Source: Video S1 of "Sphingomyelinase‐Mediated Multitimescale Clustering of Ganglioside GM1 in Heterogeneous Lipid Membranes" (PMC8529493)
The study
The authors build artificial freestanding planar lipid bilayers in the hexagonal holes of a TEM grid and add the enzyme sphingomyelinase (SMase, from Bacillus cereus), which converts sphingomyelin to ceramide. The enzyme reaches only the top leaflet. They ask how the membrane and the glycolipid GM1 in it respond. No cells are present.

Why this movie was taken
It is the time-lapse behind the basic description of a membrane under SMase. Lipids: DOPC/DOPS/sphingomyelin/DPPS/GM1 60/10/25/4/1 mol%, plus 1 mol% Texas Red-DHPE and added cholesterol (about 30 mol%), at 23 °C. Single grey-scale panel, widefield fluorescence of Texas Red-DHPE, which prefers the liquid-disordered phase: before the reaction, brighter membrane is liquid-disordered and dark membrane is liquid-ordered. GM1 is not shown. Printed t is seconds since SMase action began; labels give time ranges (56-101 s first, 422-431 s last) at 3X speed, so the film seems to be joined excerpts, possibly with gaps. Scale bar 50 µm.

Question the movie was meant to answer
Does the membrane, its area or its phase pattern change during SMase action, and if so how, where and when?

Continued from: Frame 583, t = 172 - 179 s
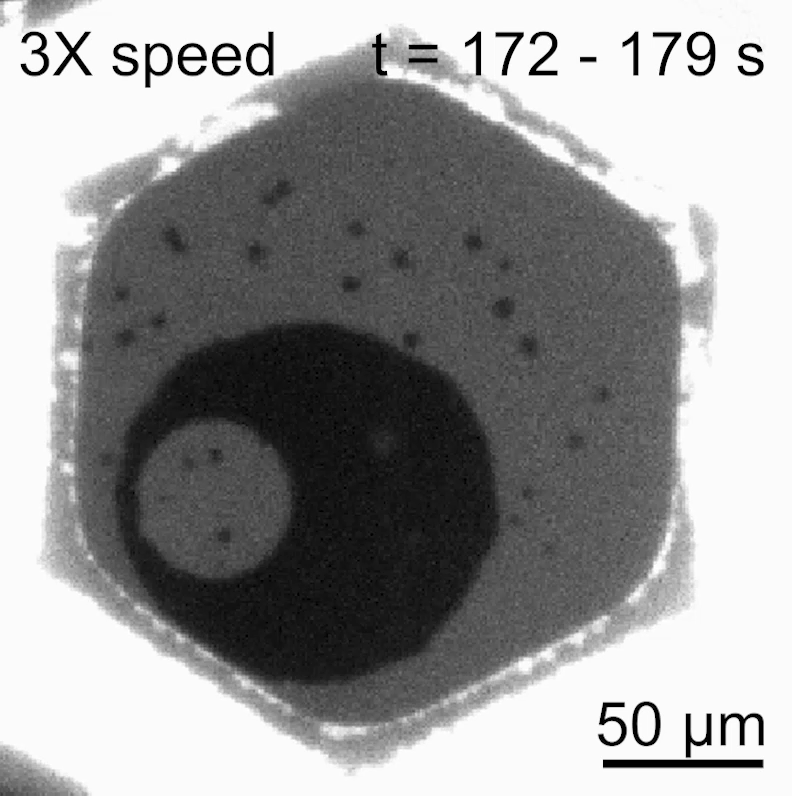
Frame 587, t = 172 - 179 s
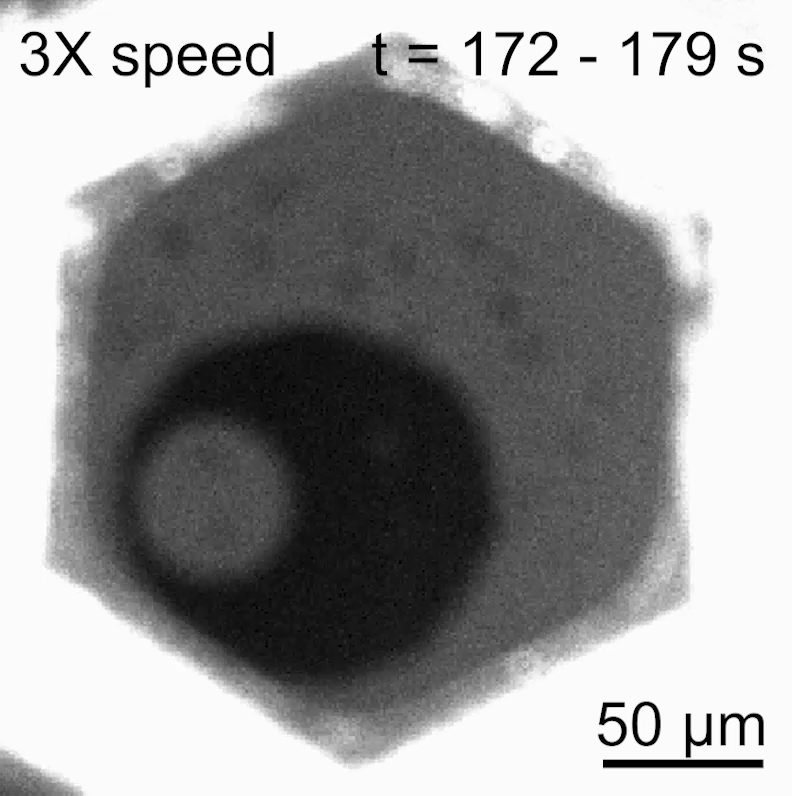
The membrane shows no reorganisation that can be separated from a loss of focus. The patches, phase borders and lipid rim at the grid all blur together, so the focal plane has probably shifted relative to the whole grid. One-sided ceramide production could make a bilayer bow out of plane, but bowing alone should leave its anchored rim sharp, so this is not evidence for it.

The ceramide-driven patches have not dissolved. The larger ones outside the ordered domain remain as faint smudges at nearly the same positions, while those inside the island are almost lost in the blur. The ordered domain and island keep their sizes and places, so no net phase conversion is resolved. The domain's corners look softer, but blur alone would do this, so the stiffened-edge reading is neither strengthened nor weakened.

The faint spot inside the ordered domain fades along with the patches, which suggests that it lies in or close to the membrane.

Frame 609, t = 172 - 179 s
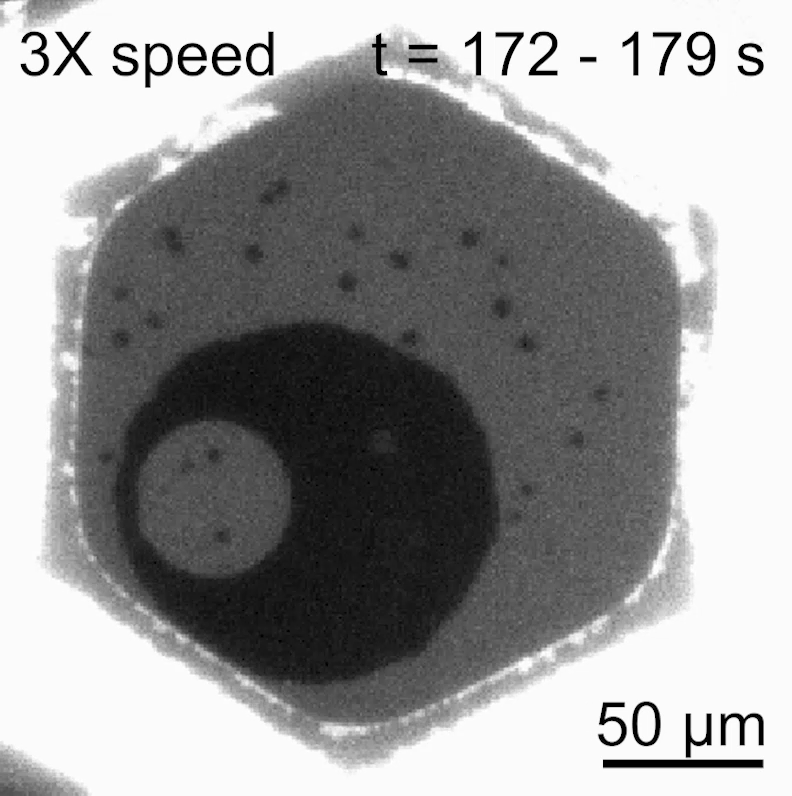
The membrane regains its patches and corners as focus returns, confirming that the blur hid structures the reaction had already made. Phase borders, patches and rim sharpen together, and the patches reappear in nearly the same places and number, so none of this is new nucleation. The patches then drift little, and the two-lobed and elongated ones still have not rounded. The patch beside the ordered domain's upper border stays distinct, which again fits ceramide-rich solid, although a short contact cannot exclude a fluid domain that merges slowly.

The ordered domain keeps its area and its faceted outline on the side away from the island, supporting a stiffened edge. Its side nearest the rim runs straight alongside the lipid reservoir, so confinement there could flatten that stretch without stiffening. The island remains round, about 49 µm wide, with its three main patches separate.

The faint spot inside the ordered domain also sharpens in place, consistent with its lying in or close to the membrane.

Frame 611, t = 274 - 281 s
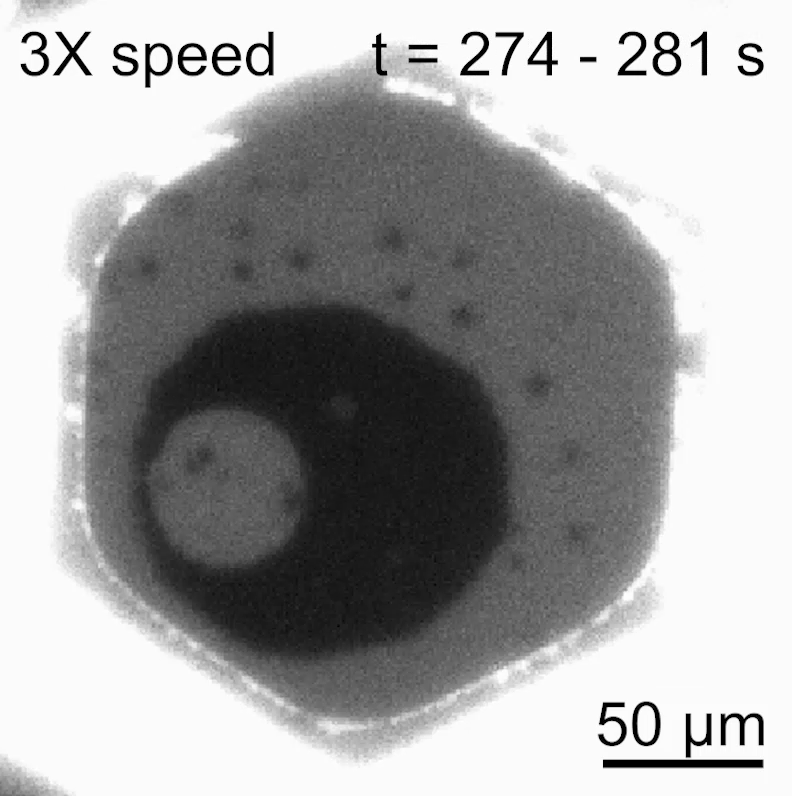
Across an unfilmed gap of about 95 s, the patch population hardly grows, so net patch formation in the disordered phase has probably levelled off. Fewer patches are resolved and they look fainter, but phase borders are also soft, so much of this is probably focus and dissolution cannot be shown. Inside the island, two patches have met in a lobed cluster, while another lies near the border.

The ordered domain, still faceted, has moved about 6 µm away from the rim nearest it, and its width and height are both down about 2%. The free membrane has lost roughly another 4-5% of its area, narrowing by about 5 µm, with its edge further from the grid on most sides. Tighter ceramide packing, or area drawn into the rim reservoir, could shrink both. The domain's change is near the focus error, but the membrane's is not. The island is slightly larger, at about 50 µm.

The faint spot has come about 12 µm closer to the island, and its smaller companion, until now about 30 µm from it, is now about 50 µm away. If both lie in the membrane, the ordered interior is flowing and still fluid, so any stiffening is probably confined to the outer edge.

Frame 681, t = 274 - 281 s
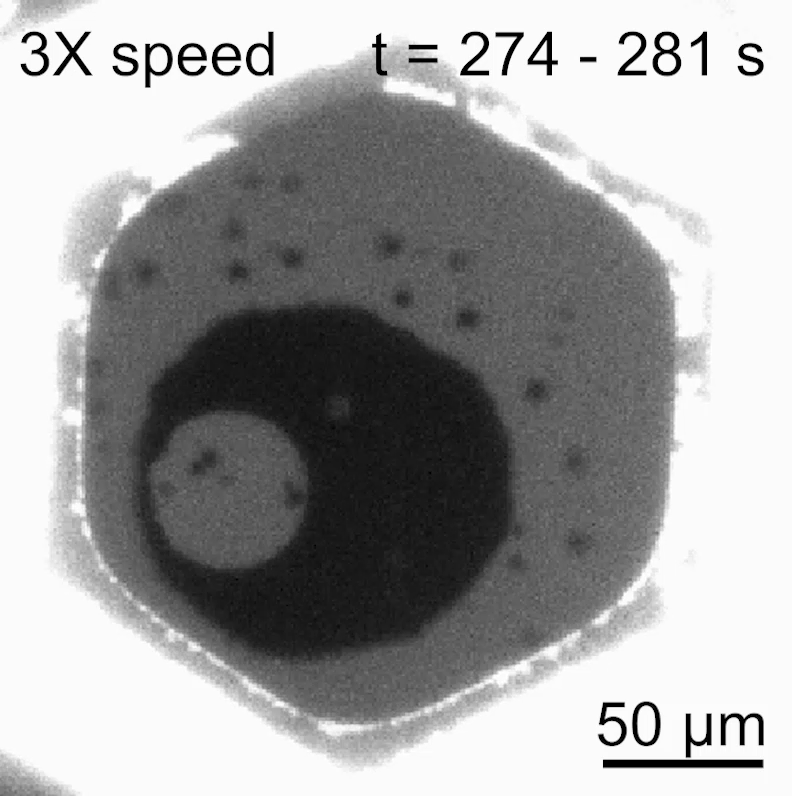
The disordered phase still holds its ceramide-driven patches. As focus sharpens, patches above and beside the ordered domain regain contrast together with the phase borders and rim, at about the same number as before the gap and slightly broader. This is recovery of detail, not new nucleation, and there is no sign that they are dissolving.

Inside the island, the touching pair remains two-lobed and another patch sits against the border without visibly blending in, while more faint ones are resolved. Contact without coalescence again fits ceramide-rich solid better than fluid domains, although a few seconds is a short test.

The surrounding membrane still flows: patches above the ordered domain move up to 2-3 µm toward the island's side, while others beside it move 1-2 µm the other way around it and the domain itself shifts only about 1 µm. The domain keeps its corners, and its slightly reduced size persists in sharper focus, making real shrinkage or reshaping somewhat likelier. The free membrane also stays smaller in sharp focus, so that loss of area is real. The island stays round and about 50 µm wide.

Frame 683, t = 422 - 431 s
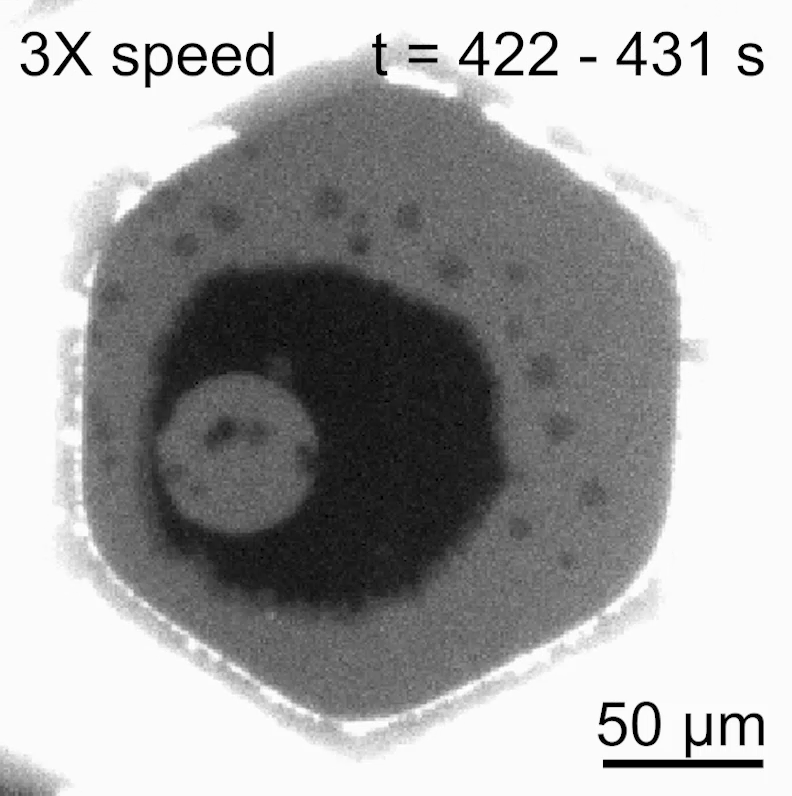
The ordered domain now appears to be losing membrane from its outer edge. Across an unfilmed gap of about 141 s its width falls from about 117 to 113 µm and its filled area by about 5%, though the blurred edge makes this approximate. The outer border turns ragged, most clearly along the side facing the lower rim, with small scallops and a fringe of intermediate dye signal about twice as wide as the sharp border before. The island's border stays as sharp as before and round at about 50 µm, so focus alone cannot explain this. Continuing sphingomyelin loss is probably eroding the ordered phase there; the fringe could be membrane ordered in only one leaflet. Why the inner border is spared is unclear.

Patches outside the domain are broader, about 7 µm, and exclude the dye less than before, but none has clearly joined it. Inside the island, the touching pair is still two-lobed after more than 140 s, the strongest support yet for ceramide-rich solid.

The domain has moved about 14 µm further from the nearest rim. The faint spot has reached the island's border without blending in, and its companion is now about 65 µm away, which again fits flow within the ordered phase. The free membrane has not shrunk further, so its loss of area has stopped.

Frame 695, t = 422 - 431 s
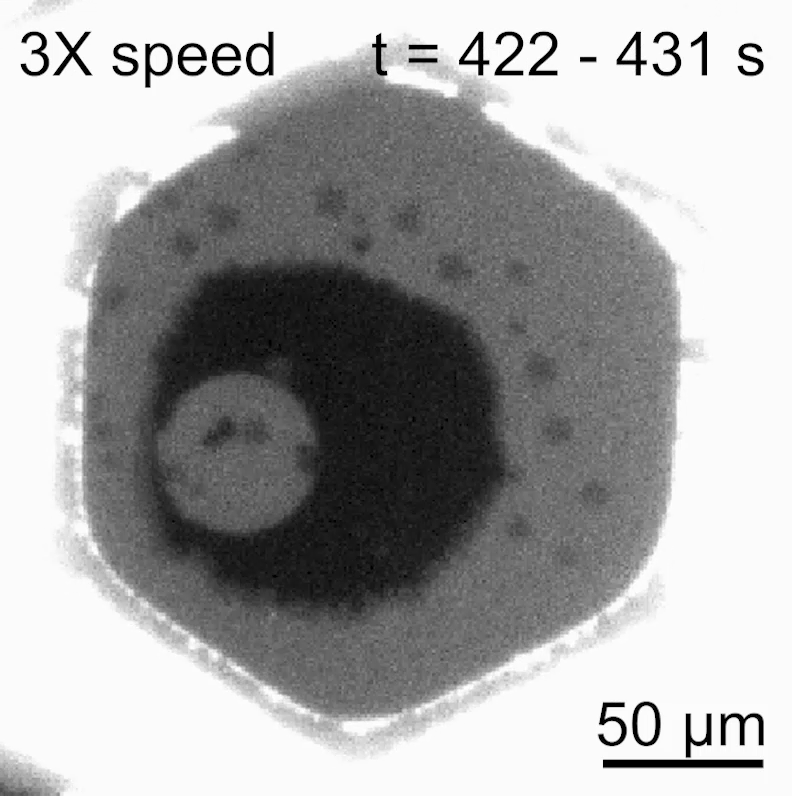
The ordered domain keeps its ragged outer border as focus sharpens slightly, so the roughness belongs to the membrane and is not blur. The scallops on the side facing the lower rim, and finer ones now resolved along the upper border, are only a few micrometres across. In other membranes, line tension usually smooths features this small within about a second. Their persistence would therefore point to either very low line tension or a ceramide-stiffened edge, and the lasting corner opposite the island favours stiffening, but this interval is itself only about a second long. The domain does not shrink measurably further, so any loss of ordered phase is slow on this timescale.

The patches outside the domain hold their number and diffuse, mottled look, and move less than about 1 µm, as expected from slow flow over so short a time. Inside the round island, the two-lobed pair and the patch touching its border stay in place without blending in, still consistent with ceramide-rich solid.

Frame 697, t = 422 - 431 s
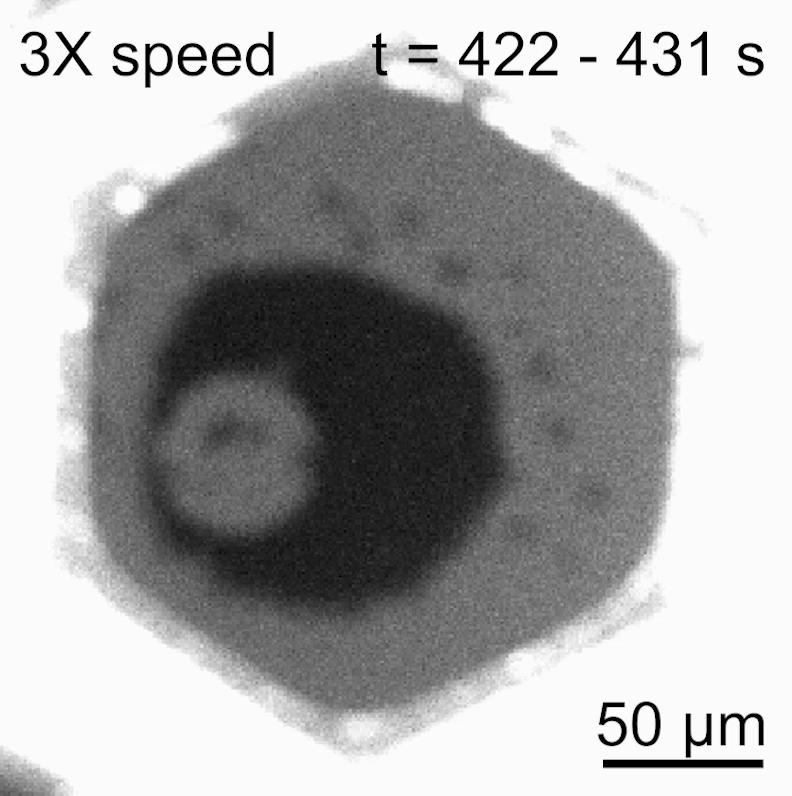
The membrane shows no change that can be separated from a loss of focus. The lipid rim at the grid, the phase borders and the patches all blur together, so the smoother outer edge of the ordered domain does not mean that line tension has recovered and rounded off the scallops. The free membrane may look slightly narrower only because the bright rim spreads inward, so this is no further loss of area.

What survives the blur is still informative. The ordered domain keeps its size and its corner opposite the island, consistent with a stiffened edge, and most patches remain as faint smudges at their previous places, as expected over a fraction of a second. The island keeps its diameter, with the touching pair still visible inside. The faint spot is now a dim bulge on the island's border; blur could produce this, so merging cannot be claimed.

After seven minutes of SMase, both phases still coexist.

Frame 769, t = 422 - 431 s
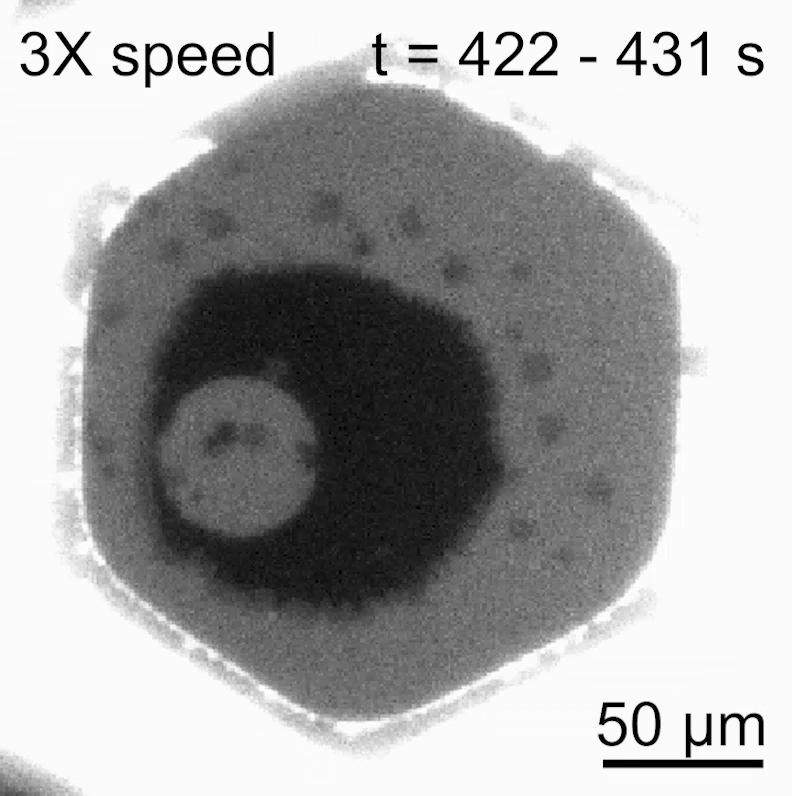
The ordered domain still has its eroded, scalloped outer border, now resolved again as focus returns, so its smoother edge in the last note was blur and line tension had not recovered. Micrometre-scale teeth reappear along the side facing the lower rim and along the upper border, and the same corners persist for the seven seconds or so of this interval, long enough to favour a stiffened edge over a fluid one. The island's border stays smooth and round at about 50 µm apart from the patch touching it, so whatever roughens the outer edge still spares the inner one.

The patches outside the domain return within 1-3 µm of their earlier places, so the disordered membrane still flows slowly, with no clear nucleation, joining or loss. The largest, roughly 8 µm across, are wide enough to resolve yet much brighter than the ordered domain. That intermediate dye level would fit order or ceramide-rich solid in only the enzyme-exposed leaflet, though fine mixed clusters could look similar.

Inside the island, the touching pair remains two-lobed, with one lobe darker, and the patch at its border is still distinct. The faint spot is again separate, just outside the island, so it has not merged.

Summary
The membrane is a fluid bilayer whose sphingomyelin-, saturated lipid- and cholesterol-rich ordered phase excludes Texas Red-DHPE. SMase converts top-leaflet sphingomyelin to ceramide, which should alter packing and line tension.

At 56-101 s, one ordered domain about 115 µm across encloses a round disordered island of about 48 µm. Small dye-poor patches in the surrounding disordered phase rise from two or three to about a dozen, the domain's border begins to facet, and the free membrane starts to shrink. By 140-149 s, about twenty larger patches are present and three sit in the isolated island, suggesting local formation. At 172-179 s they drift and touch without rounding up, while the domain's facets persist. Patch number changes little by 274-281 s.

By 422-431 s, the domain's outer border is scalloped and its width is about 112 µm, while the island's border stays smooth; patches are broader and exclude the dye less. Both phases persist. Ceramide-rich solid probably explains the patches and corners, and sphingomyelin loss the erosion, but neither lipid was imaged. In other membranes, ceramide-rich domains pack as gel, more tightly than the liquid-ordered phase (PMC9330320), and can have irregular contours (PMC10049649).

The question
Yes, both phase pattern and area change. Patches multiply from 56 s to about 149 s, and the domain facets from late in the first excerpt, with corners that hold their places within each excerpt, then roughens by 422-431 s. The ordered phase keeps its area until 179 s, is perhaps 2-3% smaller by 274-281 s, and has lost roughly 9% by 422-431 s (6-12% depending on where its blurred border is drawn).

The free membrane shrinks steadily: by 2-3% within the first excerpt, about 5% by 140-149 s, 7-9% by 172-179 s and 11-13% by 274-281 s, with no further loss by 422-431 s. Its edge retreats from the grid and its corners round off. Because the ordered domain keeps its area until 179 s, the early loss comes from the disordered phase. Tighter packing and lipid uptake by the rim cannot be told apart. Bending, leaflet identity and enzyme dependence are not shown; there is no enzyme-free control.

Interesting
First, the outer border roughens while the island's stays round, although the enzyme can reach membrane on both sides. Ceramide or cholesterol exchange may be limited inside the small, enclosed island. The contrast is clear, its cause speculative. Varying island size and imaging labelled ceramide would test this.

Second, late patches, broad and only moderately dye-poor, could be ordered or solid in one leaflet. The two-lobed pair persisting from 274-281 to 422-431 s supports solid; confidence is moderate. Bleaching recovery would test fluidity, and leaflet-selective dye quenching would test sidedness.

Third, two faint spots inside the ordered domain stay about 28-33 µm apart until 179 s, then separate to about 50 µm by 274-281 s and 65 µm by 422-431 s, as the larger reaches the island's border without visibly blending. The interior may flow beneath a stiffened outer edge, or the spots may be attached lipid sliding over it. Their motion is clear, their identity not. Focus stacks, particle tracking and bleaching of interior versus edge, with inactive enzyme as control, would separate these.

